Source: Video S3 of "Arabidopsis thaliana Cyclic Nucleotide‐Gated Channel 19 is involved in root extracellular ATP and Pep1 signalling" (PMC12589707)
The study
The authors apply damage-associated signals, extracellular ATP or the peptide Pep1, to roots of Arabidopsis thaliana. They compare cytosolic free calcium and gene expression in wild type (Col-0) and in mutants lacking the channel CNGC19, to test whether this channel takes part in the responses.

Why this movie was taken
It is the control treatment for the ATP experiments, in one representative Col-0 root. 1 µl of 0.6 mM NaCl, without ATP, was added directly to the root tip at 50 s. The root expresses the cytosolic calcium reporter GCaMP3 from the 35S promoter (green, single-colour intensity, brighter when calcium rises). Single panel; the root apex points down. Images were taken every 5 s for 300 s (61 frames), so the addition falls at about frame 11. No clock or scale bar is visible in the frames seen; the paper analyses about the last 2.5 mm of the root tip.

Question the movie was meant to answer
Does GCaMP3 fluorescence in the root change after the NaCl solution is added and, if so, when, where and by how much?

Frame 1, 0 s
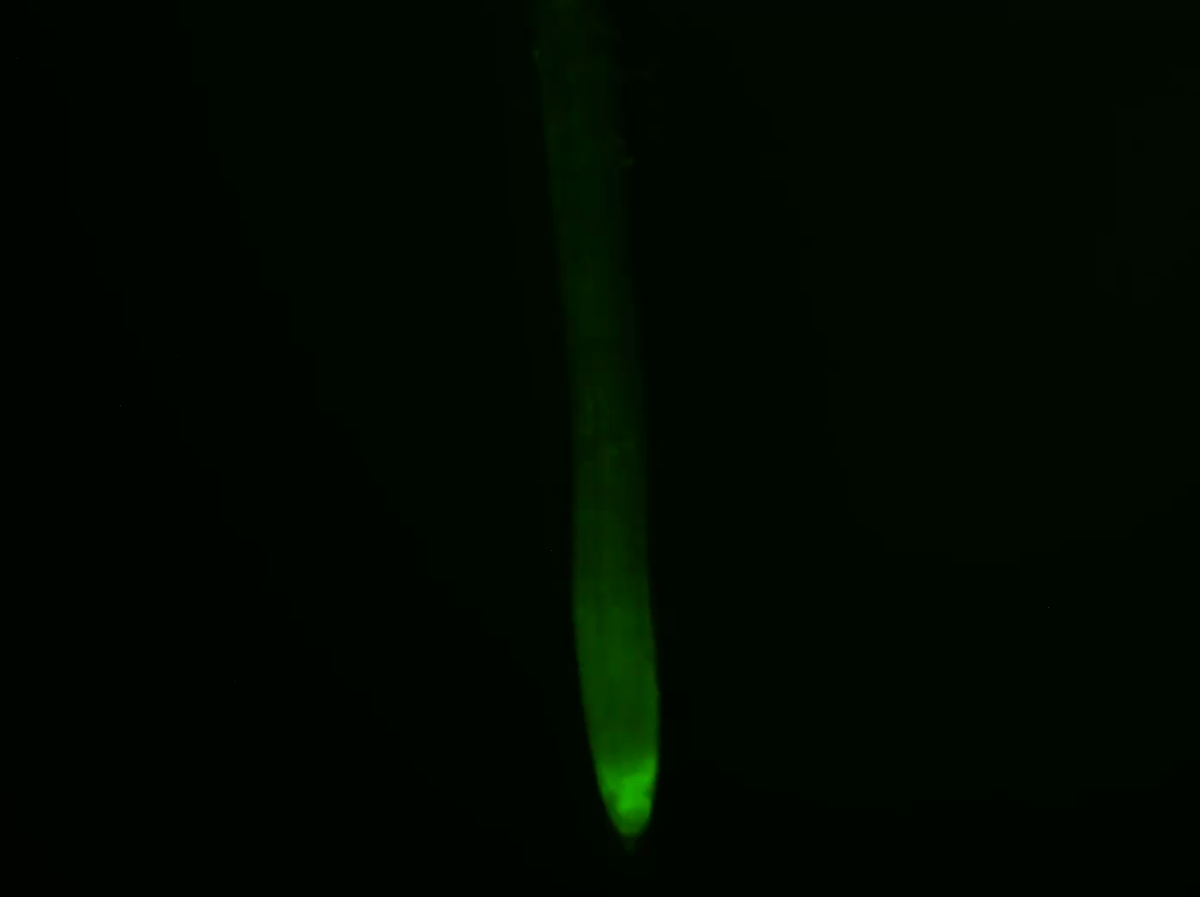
The root tip is at rest, 50 s before treatment, and this frame sets its baseline. At the apex, the root cap covers a meristem of small, cytoplasm-rich cells. Shootward, the cells elongate and their vacuoles expand, leaving only a thin layer of cytosol. Plant cells generally keep cytosolic calcium near 100 nM, far below the levels in wall and vacuole. Opening channels therefore lets calcium rush in, and pumps and exchangers then remove it. GCaMP3 reports this because calcium-bound calmodulin changes the reporter's shape and makes it fluoresce more.

In Arabidopsis, extracellular ATP is sensed by the receptor kinase P2K1 (DORN1) and triggers calcium entry; the study asks whether CNGC19 contributes. This root has the channel but will receive only dilute NaCl, probably too weak to cause salt stress. The control thus tests whether the drop itself, through touch, wetting or a slight ionic change, evokes a signal.

GCaMP3 is brightest in the cap region and extreme tip, moderate through the meristem and faint in the older root. With a single-intensity reporter, this gradient need not mean more calcium at the tip: denser cytoplasm and uneven 35S expression probably contribute. One frame cannot show whether calcium is steady, so changes must be judged against each region's own baseline.

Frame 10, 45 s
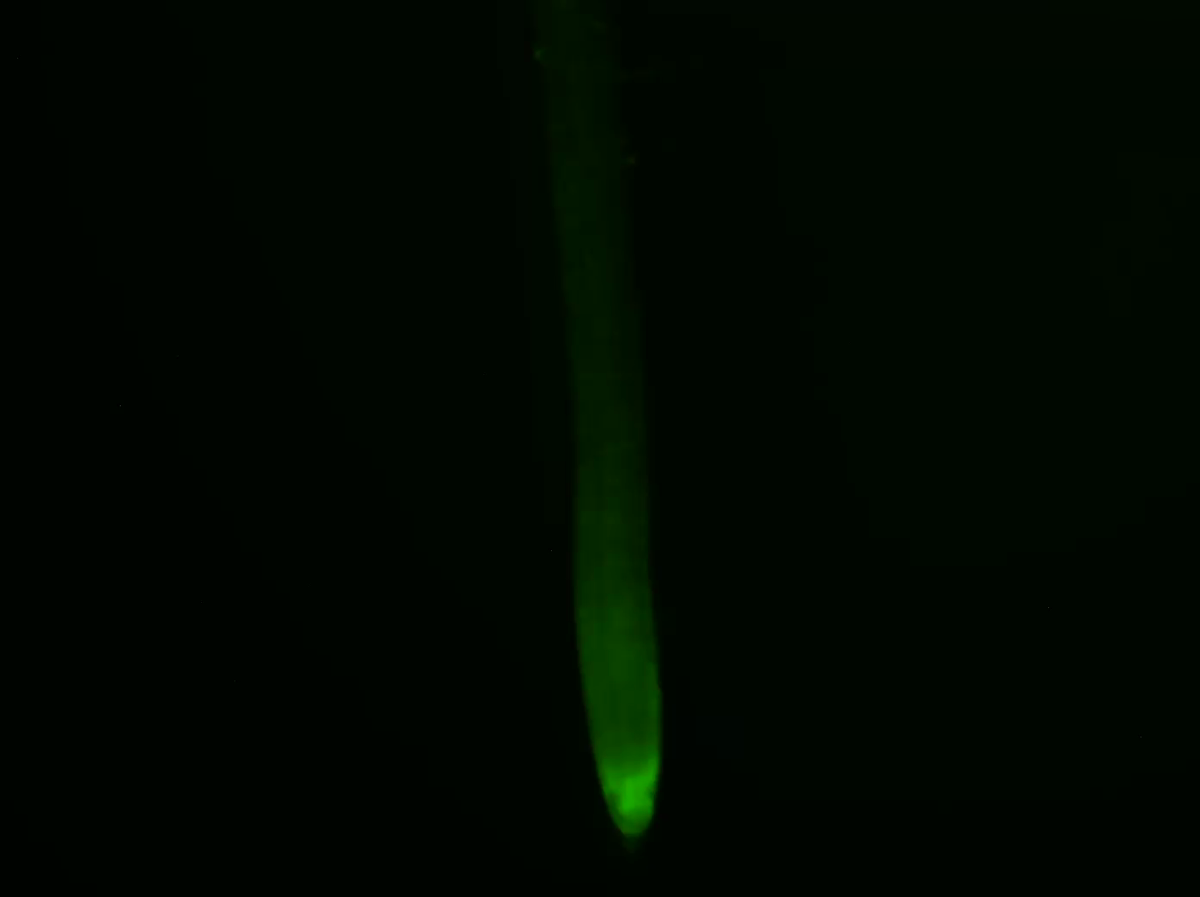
The root holds its resting calcium state right up to the treatment. Through the last 45 s before the drop, GCaMP3 keeps the same pattern, with a bright cap region, a moderate meristem and faint older tissue, and no wave or local flash crosses any zone. Influx and removal of calcium therefore appear to be balanced at the tissue level. Signals in single cells, or small oscillations, could still be lost at this resolution.

This steadiness answers the question left open at 0 s. The bright tip is a standing feature of this root rather than a transient caught by chance, which fits dense cytoplasm or uneven reporter expression, although a sustained calcium difference is not excluded. The root also shows no visible sign of a continuing response to mounting or to the excitation light. A clear rise soon after 50 s could therefore reasonably be attributed to adding the drop.

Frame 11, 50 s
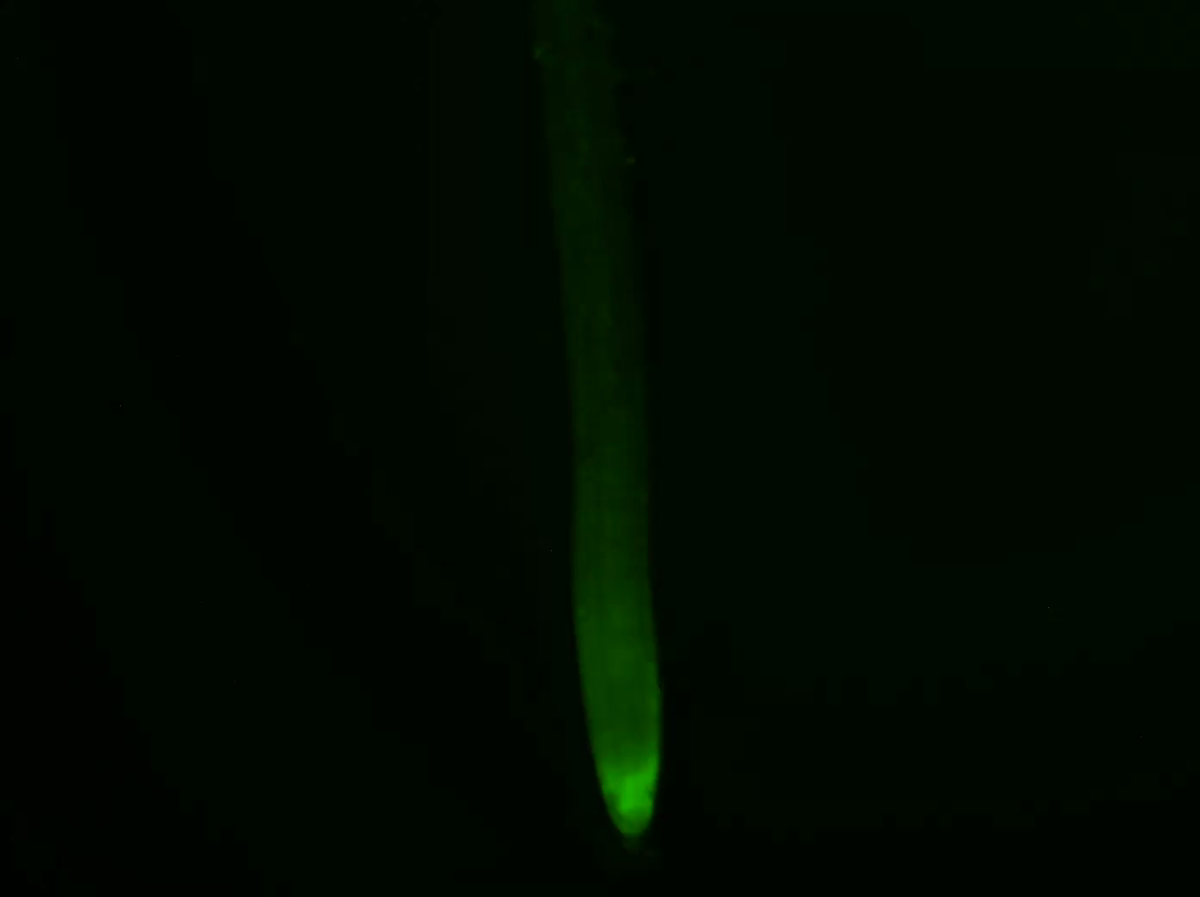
The root shows no calcium rise at the nominal moment of NaCl addition. GCaMP3 keeps its resting pattern from cap to older root, and no zone brightens above its own baseline. The cap is, if anything, marginally dimmer while the medium beside the root is faintly brighter. Because the two shift in opposite directions and only slightly, arriving liquid altering the light path, or image noise, is a likelier cause than a real fall in cap calcium.

This frame cannot yet show that the root ignores the drop. The root is not displaced and no liquid front is visible, so the solution may have only just reached the cells, or not yet. In other studies of Arabidopsis roots, touch and bending raise cytosolic calcium within seconds, probably through mechanically sensitive channels. If the drop's impact or wetting is enough to trigger such entry, the outer cells of the tip should brighten in the next few frames.

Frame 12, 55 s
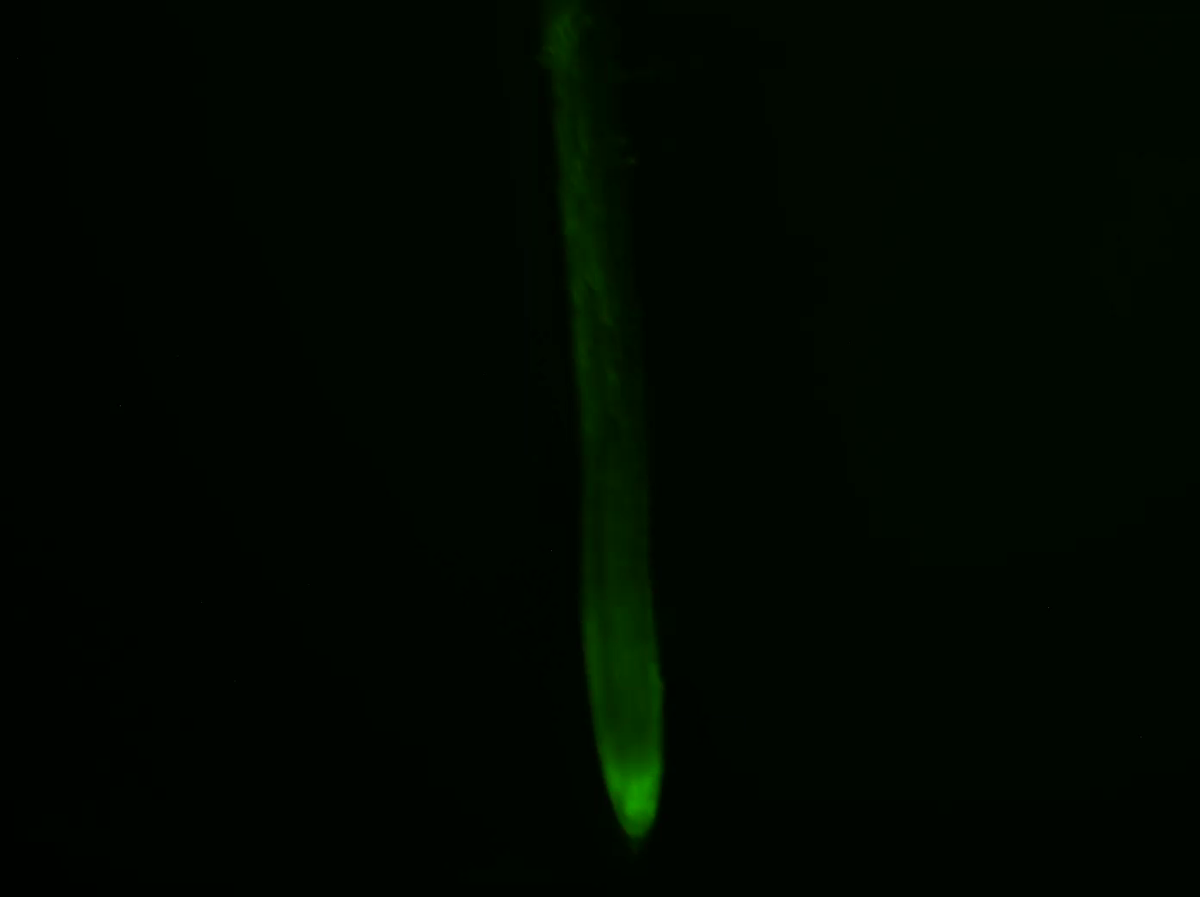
The drop has now probably reached the root, but the tip shows no calcium surge. GCaMP3 falls at once in the cap, by about 15%, and in the meristem, by about a quarter. The touch-triggered rise in the outer tip cells that I considered is not seen so far. A fall this abrupt over the whole tip is more likely a lens effect of the liquid than calcium removal, so from here tip changes must be judged against this lower level as well as the pre-drop one.

The older root does change. GCaMP3 brightens along one flank, in streaks and patches that look like elongated surface cells, while the opposite flank dims. In the same 5 s the root's outline narrows and shifts slightly, and the medium returns to its earlier darkness, so liquid spreading along the root has probably altered focus and refraction, which alone could produce this one-sided pattern. A real calcium rise is also possible: wetting, slight bending or sudden dilution around the cells could open mechanically sensitive channels there. A calcium transient should fade over tens of seconds while the new outline persists, whereas an optical change should last as long as the altered view.

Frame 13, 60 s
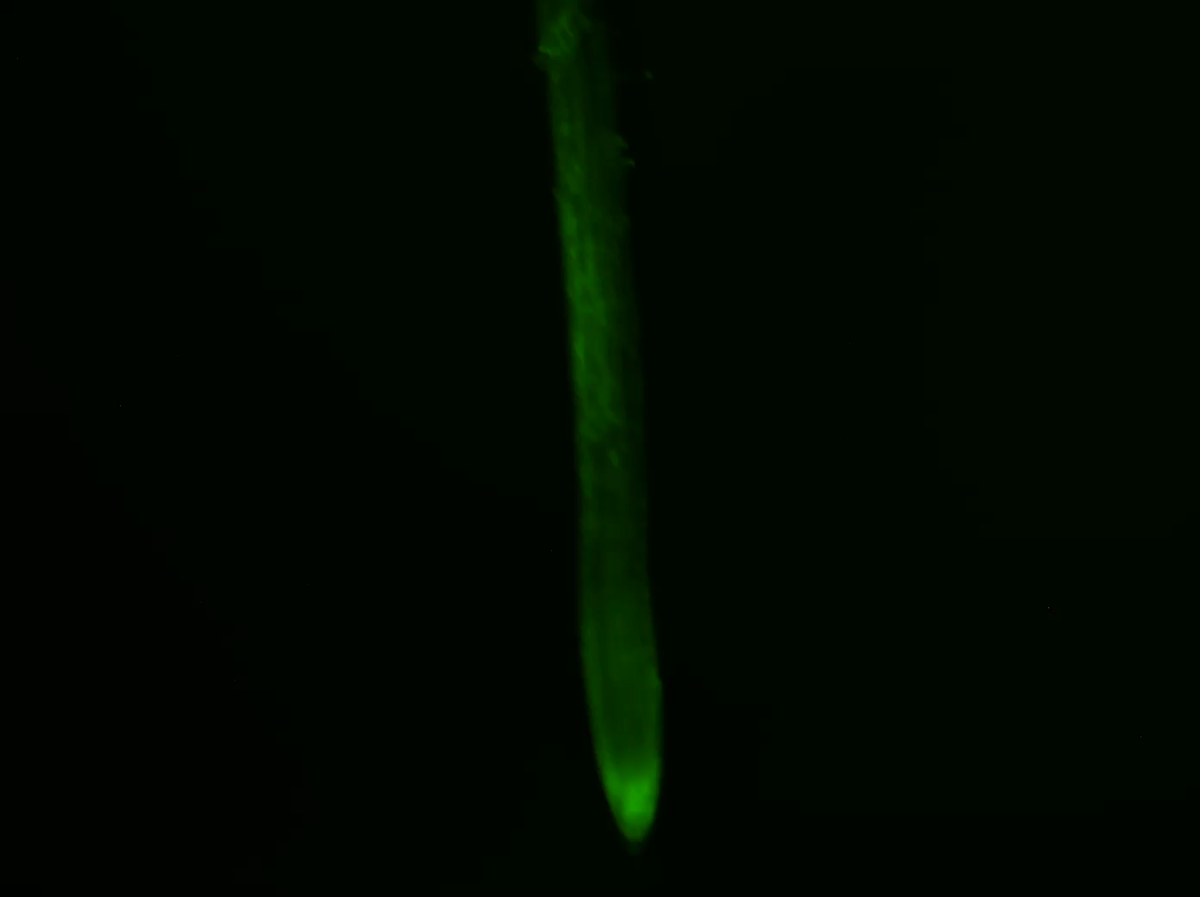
The older root now shows a strong GCaMP3 rise, probably because calcium is entering the cytosol of its surface cells. Within 5 s the signal climbs to roughly 2.3-3.5 times its pre-drop level along almost five root diameters, nearly at once, so this first step is not a travelling wave. It is strongest as elongated streaks on the flank that brightened at 55 s; the opposite flank rises too, but less. A gain this large over a broad stretch, without brighter medium, makes a purely optical cause less likely than I suggested. Optics still contribute: the older root shifts sideways, the image sharpens there, and small protrusions, probably young root hairs, come into view.

The cap and meristem stay near their 55 s level, so no visible wave starts at the treated apex. The response, if real, is regional. A stimulus that reaches all these cells together, such as liquid running along the root, dilution of their surroundings or slight bending, fits the near-simultaneous onset. It could stretch epidermal membranes and open mechanically sensitive channels, with entry outpacing removal by pumps; the movie does not identify the channel. A fall back while the root keeps this new position would confirm a transient.

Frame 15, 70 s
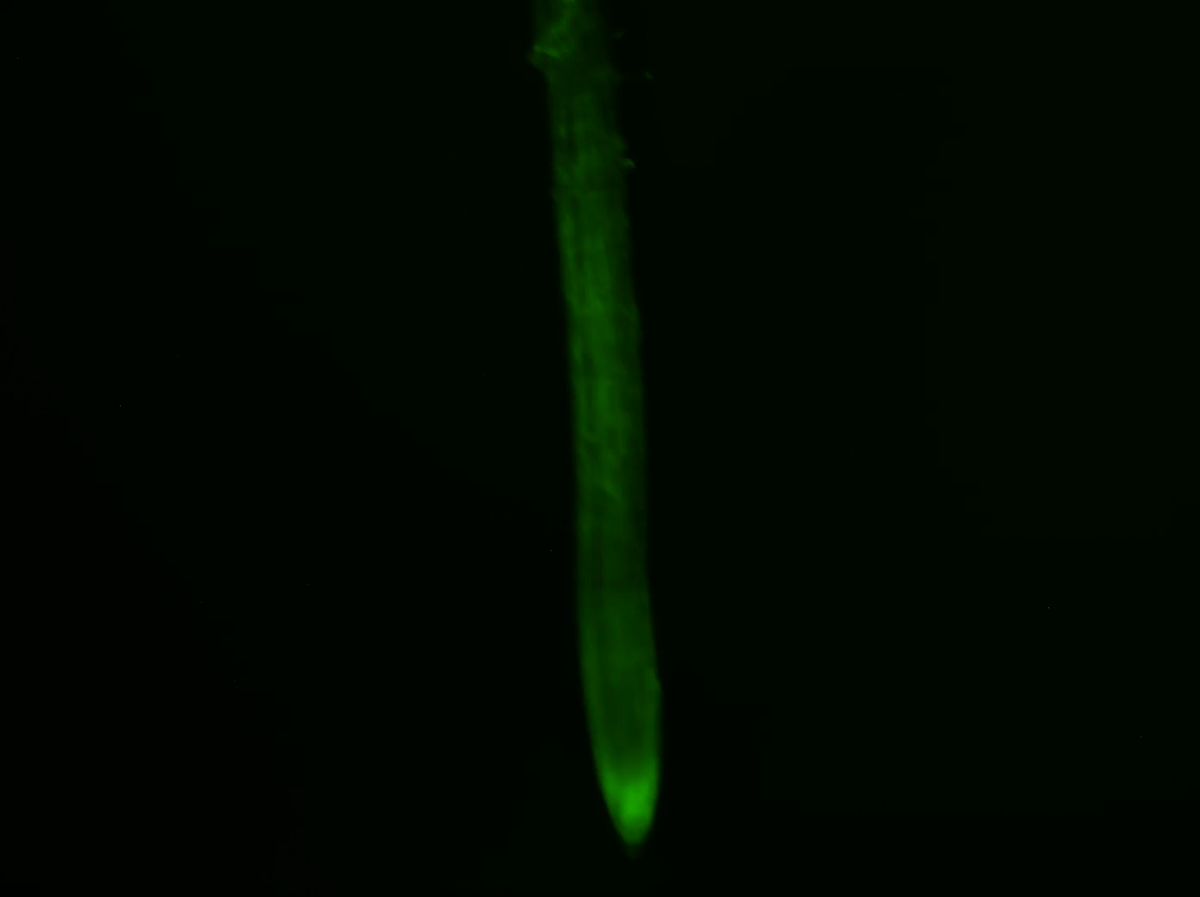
The calcium rise in the older root is probably spreading through more cells while the flank that responded first begins to recover. GCaMP3 now reaches across to the opposite, previously dim flank, and its lower edge advances toward the tip by roughly one root diameter in 10 s. Over the same time the sharp streaks on the first flank fade, as expected if pumps and exchangers are clearing calcium there while entry continues in neighbouring cells.

Neighbours might be recruited by a signal passing between cells, or by liquid or strain reaching them later; the movie cannot separate these. The fading only partly meets my test for a transient, because the older root still shifts slightly and loses sharpness, so rolling or refocusing could also even out the two flanks. The steady tipward advance is harder to explain that way.

The cap stays near its 60 s level, so the rise is still not a wave starting at the apex.

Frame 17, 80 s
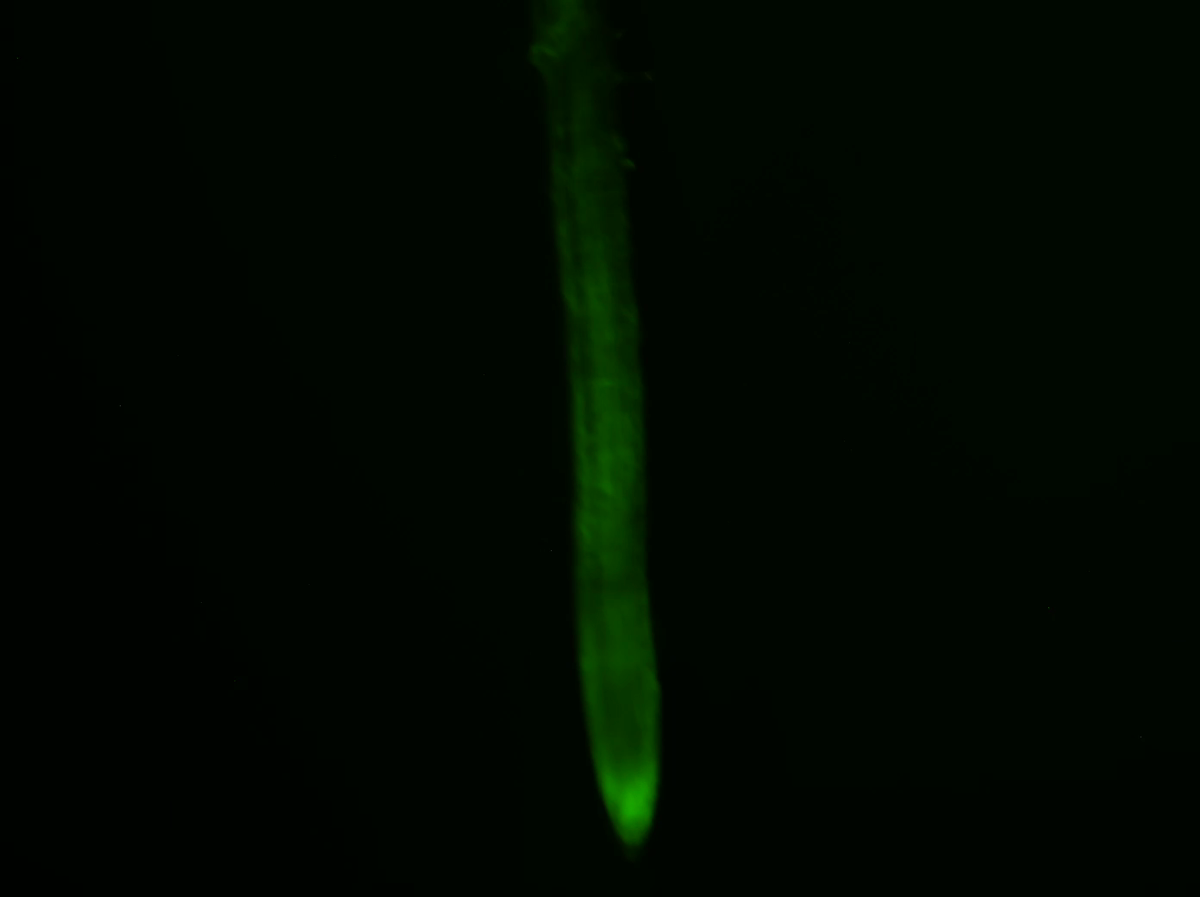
The older root is now recovering while calcium rises in younger cells nearer the tip, so the response moves along the root as a band. GCaMP3 fades through the shootward stretch that was bright at 70 s and strengthens just tipward, probably in the elongation zone. The rise has been moving tipward at about three-quarters of a root diameter per 10 s, or roughly 15 µm/s if the magnification matches the study's scaled movies.

The outline barely moves, so the fall behind the band better meets my test for a transient: pumps and exchangers are probably clearing calcium there while entry begins ahead. A one-time refocusing would not keep advancing, although slow spreading of liquid could still shift the view or the stimulus. This pace is far below the roughly 400 µm/s reported for salt-triggered waves in Arabidopsis roots, so a different relay, or a slowly travelling stimulus, is possible. The cap regains only a little of the signal it lost when the drop arrived.

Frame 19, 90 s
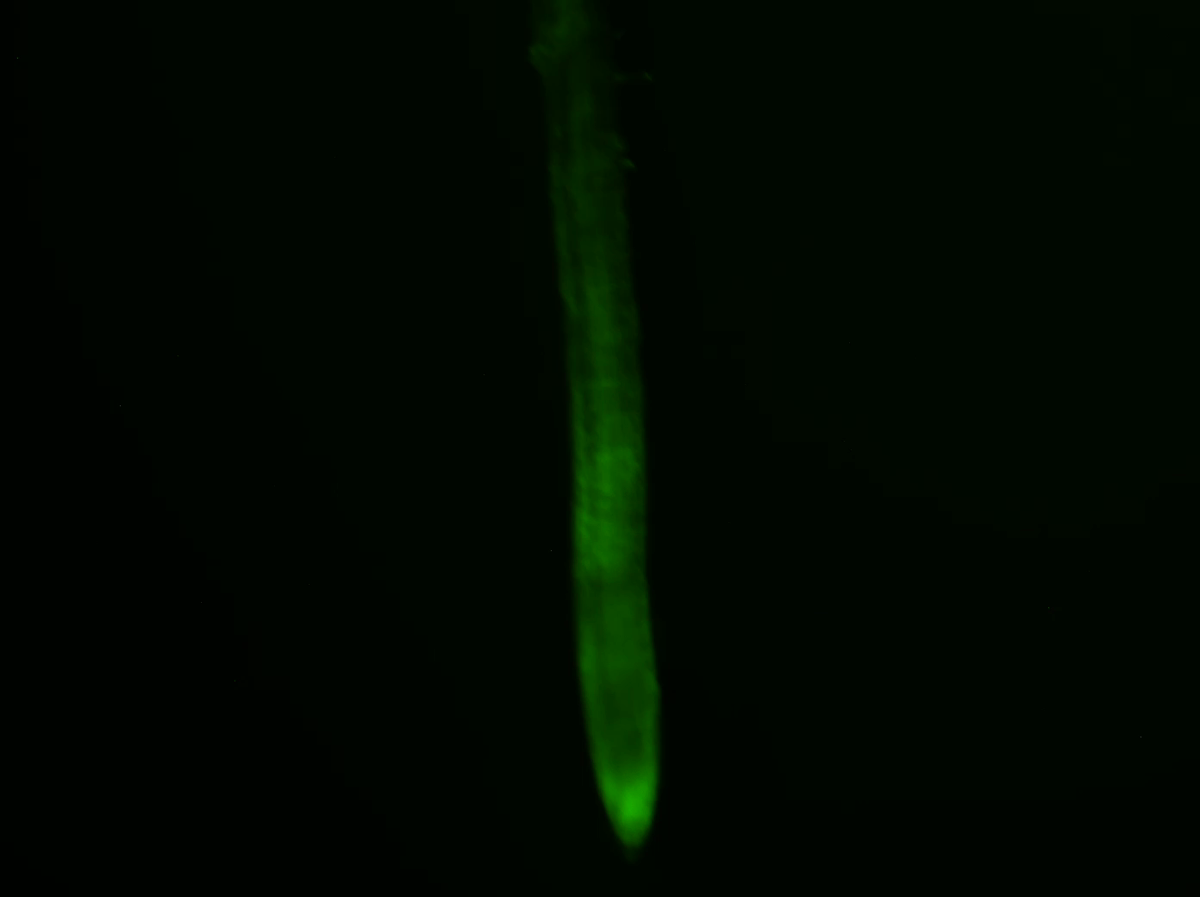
The calcium response is now concentrating in the younger cells, probably those in or near the elongation zone, while older cells continue to recover. GCaMP3 rises steadily across almost the full root width in a short band, to about three times its pre-drop level, and fades shootward of it. The outline barely moves, so this shift supports a travelling transient, with removal outpacing entry behind the band and entry still dominating within it.

The band's visible tipward edge sharpens and seems to stand still, about three to four root diameters from the apex. A slightly dim strip already lay just tipward of it, so uneven reporter level or focus probably makes this edge look like a stop. Cells within that strip have themselves begun to brighten, by about a fifth in 10 s, so the rise is passing the edge rather than ending there. A developmental boundary, perhaps the transition to the meristem, could still delay it slightly, since cells there may differ in channels, excitability or coupling. Meristem and cap show only a weak, diffuse gain that could be returning light after the drop or scatter from the band.

